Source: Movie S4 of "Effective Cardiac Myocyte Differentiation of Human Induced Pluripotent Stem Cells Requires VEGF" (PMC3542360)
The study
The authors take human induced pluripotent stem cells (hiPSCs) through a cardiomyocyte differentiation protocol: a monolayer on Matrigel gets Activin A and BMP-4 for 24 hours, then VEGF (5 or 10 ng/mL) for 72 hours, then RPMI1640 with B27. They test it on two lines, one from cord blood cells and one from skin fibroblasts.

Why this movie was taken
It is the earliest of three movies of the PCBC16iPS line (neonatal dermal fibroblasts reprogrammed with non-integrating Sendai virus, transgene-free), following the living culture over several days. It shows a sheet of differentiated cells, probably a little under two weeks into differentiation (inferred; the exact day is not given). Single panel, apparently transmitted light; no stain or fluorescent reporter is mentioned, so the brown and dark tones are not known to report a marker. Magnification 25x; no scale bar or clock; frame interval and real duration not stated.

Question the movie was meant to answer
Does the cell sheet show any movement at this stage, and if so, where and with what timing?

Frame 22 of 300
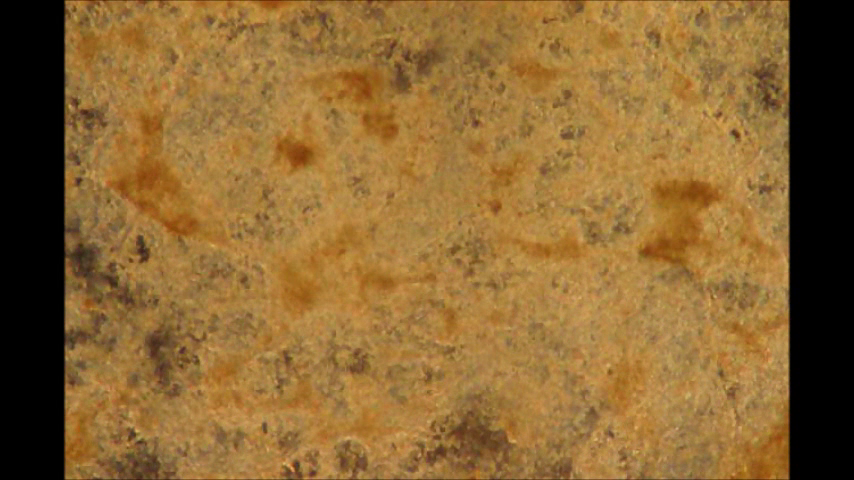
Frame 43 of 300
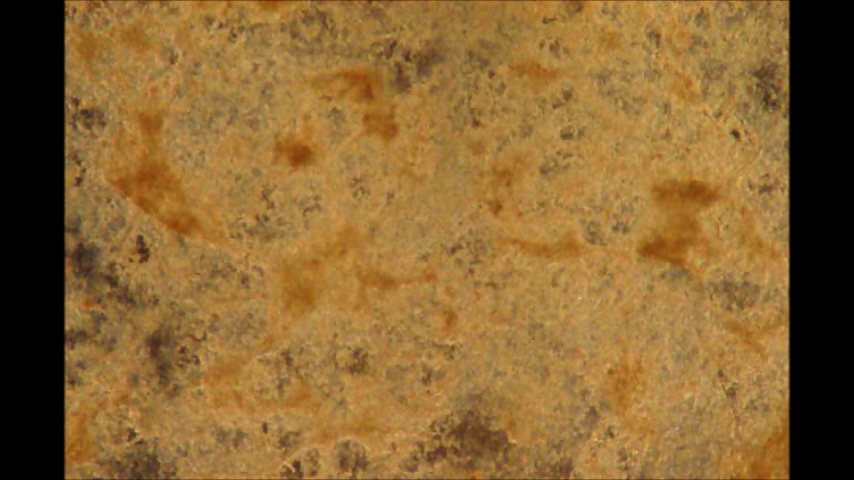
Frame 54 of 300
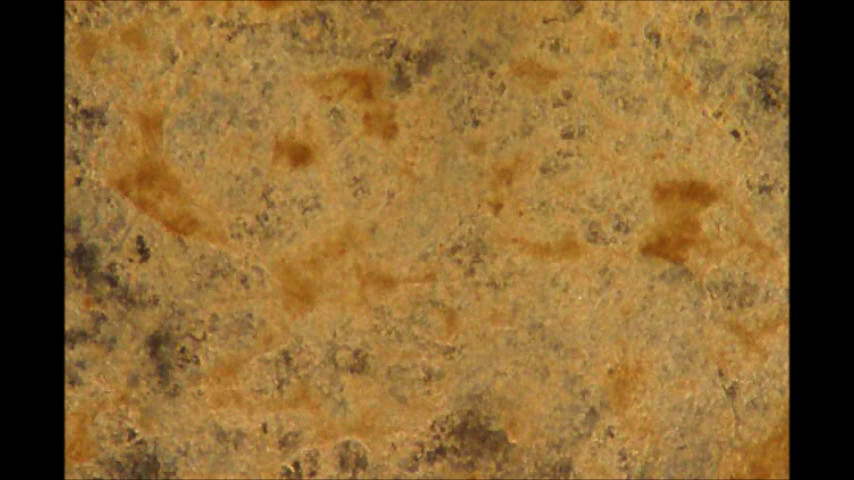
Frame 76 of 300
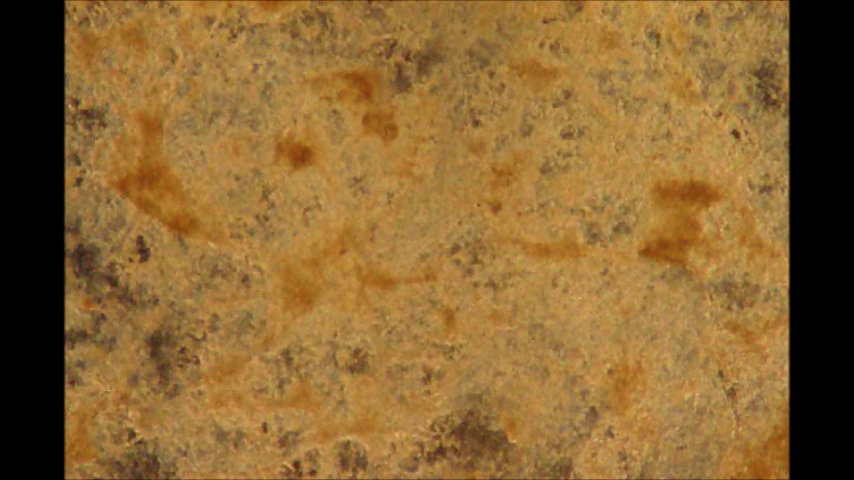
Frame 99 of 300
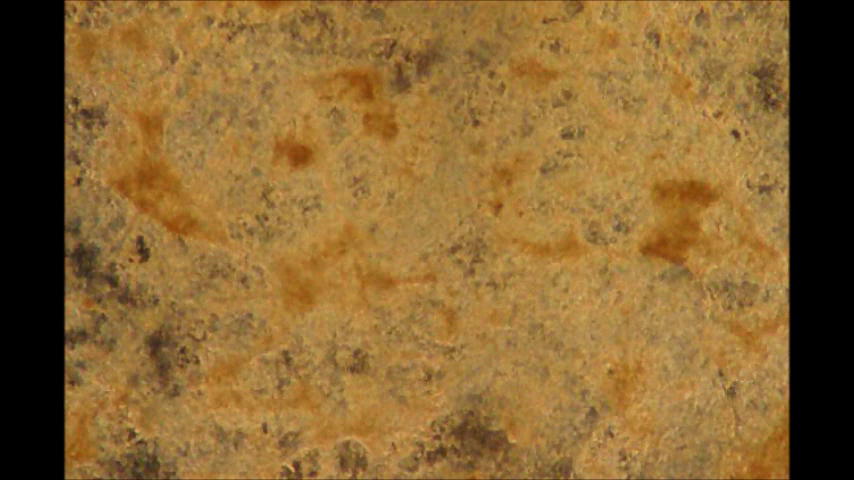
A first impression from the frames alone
The sheet beats as a repeating, ordered wave of shortening rather than a synchronous twitch. Seen in frames (per the notes): each active region shortens and relengthens about every 45 frames in the same order. The compact patch's surroundings go first, the central tissue follows at +5 to 10 frames, the strand and the broad patch's upper arm at about +15, the paired patch at about +24, and the far edge at about +37. Six waves cross and a seventh starts. Areas with dark clusters stay still, which excludes dish drift. Established: hiPSC cardiomyocytes beat spontaneously and pass excitation through gap junctions. Inference: the fixed delays suggest one excitation relayed between coupled regions. At any moment some regions are short and others are long, so a viewer looking for a common twitch would miss the rhythm.

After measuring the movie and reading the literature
Young heart-cell sheet beats as a slow wave
Two days after it began beating, one stem-cell heart sheet did not twitch all at once: in 6 of 6 complete beats the contraction crept across the filmed field in the same order, taking almost a whole beat interval to cross.

On day 2 after contraction began, this fibroblast-derived hiPSC sheet behaves as if coupled across most of the filmed field, yet so slowly that one beat is still crossing when the next is due. This rests on one movie. No electrical signal was recorded, so the relay itself is inferred.

Optical flow finds one rhythm of 45.5 frames wherever tissue moves, while lower-left, bottom-centre and upper-right areas stay still. The motion is therefore neither drift nor a codec effect; duplicated frames repeat every five.

The order is broadly as the first reader described. In the beat-averaged data, tissue at the compact patch shortens first. The wave goes down into the central tissue and forks: one arm follows the strand to the paired patch, far edge and corner, the other goes left to the broad patch. Eight right-arm sites fire in the same sequence in 6 of 6 complete waves, and three left-arm sites in 6 of 6. Delay grows linearly along the right arm, 43 frames over 865 px, r=0.995. Activation covers about 72% of the cycle, so a common twitch is not seen. Two claims are weaker: the patch leads (355,100) in only 4 of 6 single beats, and still areas are not all dark. Separate pacemakers should slip; passive tugging on a rigid plate (PMC9299844) should not give this linear delay, though only calcium or voltage mapping would exclude it.

One further pattern appears in the average. The left arm continues up and across the top toward the patch, returning after about one period, with the front fading in a narrow gap at phase about 6 and the patch starting at 11-12. That could be reentry. Against it, the two top sites follow the circuit's order in only 3 of 6 single beats, the winding number does not test the gap, and tissue on the patch's upper-left side peaks after the patch. I favour a focus and put reentry at 0.25.

The slow wave is clear in 1 of 4 measurable sheet movies. Same-line S6, nine days later, is near-synchronous; S3 keeps a two-region offset; S5 is ambiguous; S1 moves too little; S2 was not opened. Maturing coupling is plausible, not shown, since field and perhaps playback differ.

The source paper reports contraction and synchronized calcium clusters, but no wave or order in the passages read. Focal propagation that speeds up with age is known (PMC5339708). What remains is an earlier, slower example of it.

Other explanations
1. Reentry round the still left island, about 0.25 overall. FOR: phase rises round most of the ring and returns in one period. AGAINST: in single beats the two top sites fall in the circuit's order in only 3 of 6; closing-sector template correlation is about 0.4-0.65; 3-5 of 24 steps go backward; the patch's upper-left neighbour peaks after the patch, not before.
2. Separate pacemakers of equal period, about 0.03: opposed by stable lags over 6 waves.
3. Synchronous excitation with passive or delayed motion on a rigid plate, about 0.05: passive tugging is plausible locally (two-peaked speed), but a linear 43-frame delay over 865 px is hard to get that way. Only calcium or voltage mapping would exclude it.
4. Drift, focus or codec artefact, below 0.01: still areas do not share the motion; duplicates recur every 5 frames.

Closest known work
Nearest: PMC5339708 (opened). Same: a stable pacemaking source and circular propagation in human pluripotent-stem-cell cardiomyocyte monolayers, speed rising from about 35 mm/s at day 18 to 120 mm/s at day 28. Differs: electrode arrays, older sheet. Left as new: only an earlier (day 2 of beating), patchy, undisturbed culture in which one crossing takes nearly a beat interval, measured from label-free motion in one field.
PMC7511828 (opened). Same: spontaneous excitation spreading over an hiPSC sheet, label-free motion vectors. Differs: mature sheets, movement described as synchronous, contraction starting at multiple sites.
PMC5715012 (opened). Same: motion tracking of one-way contraction waves and anchored spiral reentry in hiPSC sheets. Differs: reentry drug-induced, 3D; it cites an earlier 2D reentry model around an acellular region (not opened).
PMC4452796 (opened): spontaneous reentry with a slow segment, mostly focal activity; rat cells, calcium, 255 ms period.
PMC7210299 (opened): coupling in developing hiPSC syncytium; paced mapping.
PMC9299844 (opened): rigid substrates give multiphasic motion despite uniform action potentials; the main caution.
PMC7070090 (abstract only): spontaneous circulating waves in hiPSC rings.

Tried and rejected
Phase of the divergence fundamental: reproducible between halves but patchy in space, because neighbours stretch as others shorten; used only as a check. A second loop round (440,165) does not close: its upper arc is noise. Winding number as proof of reentry: withdrawn, because it does not test the gap. Harmonic folding failed on the other movies; lag maps used instead. Conduction speed in mm/s not computed: no pixel size or confirmed frame rate. Beat-interval analysis cannot separate focus from circuit with six beats and about 1-frame resolution.

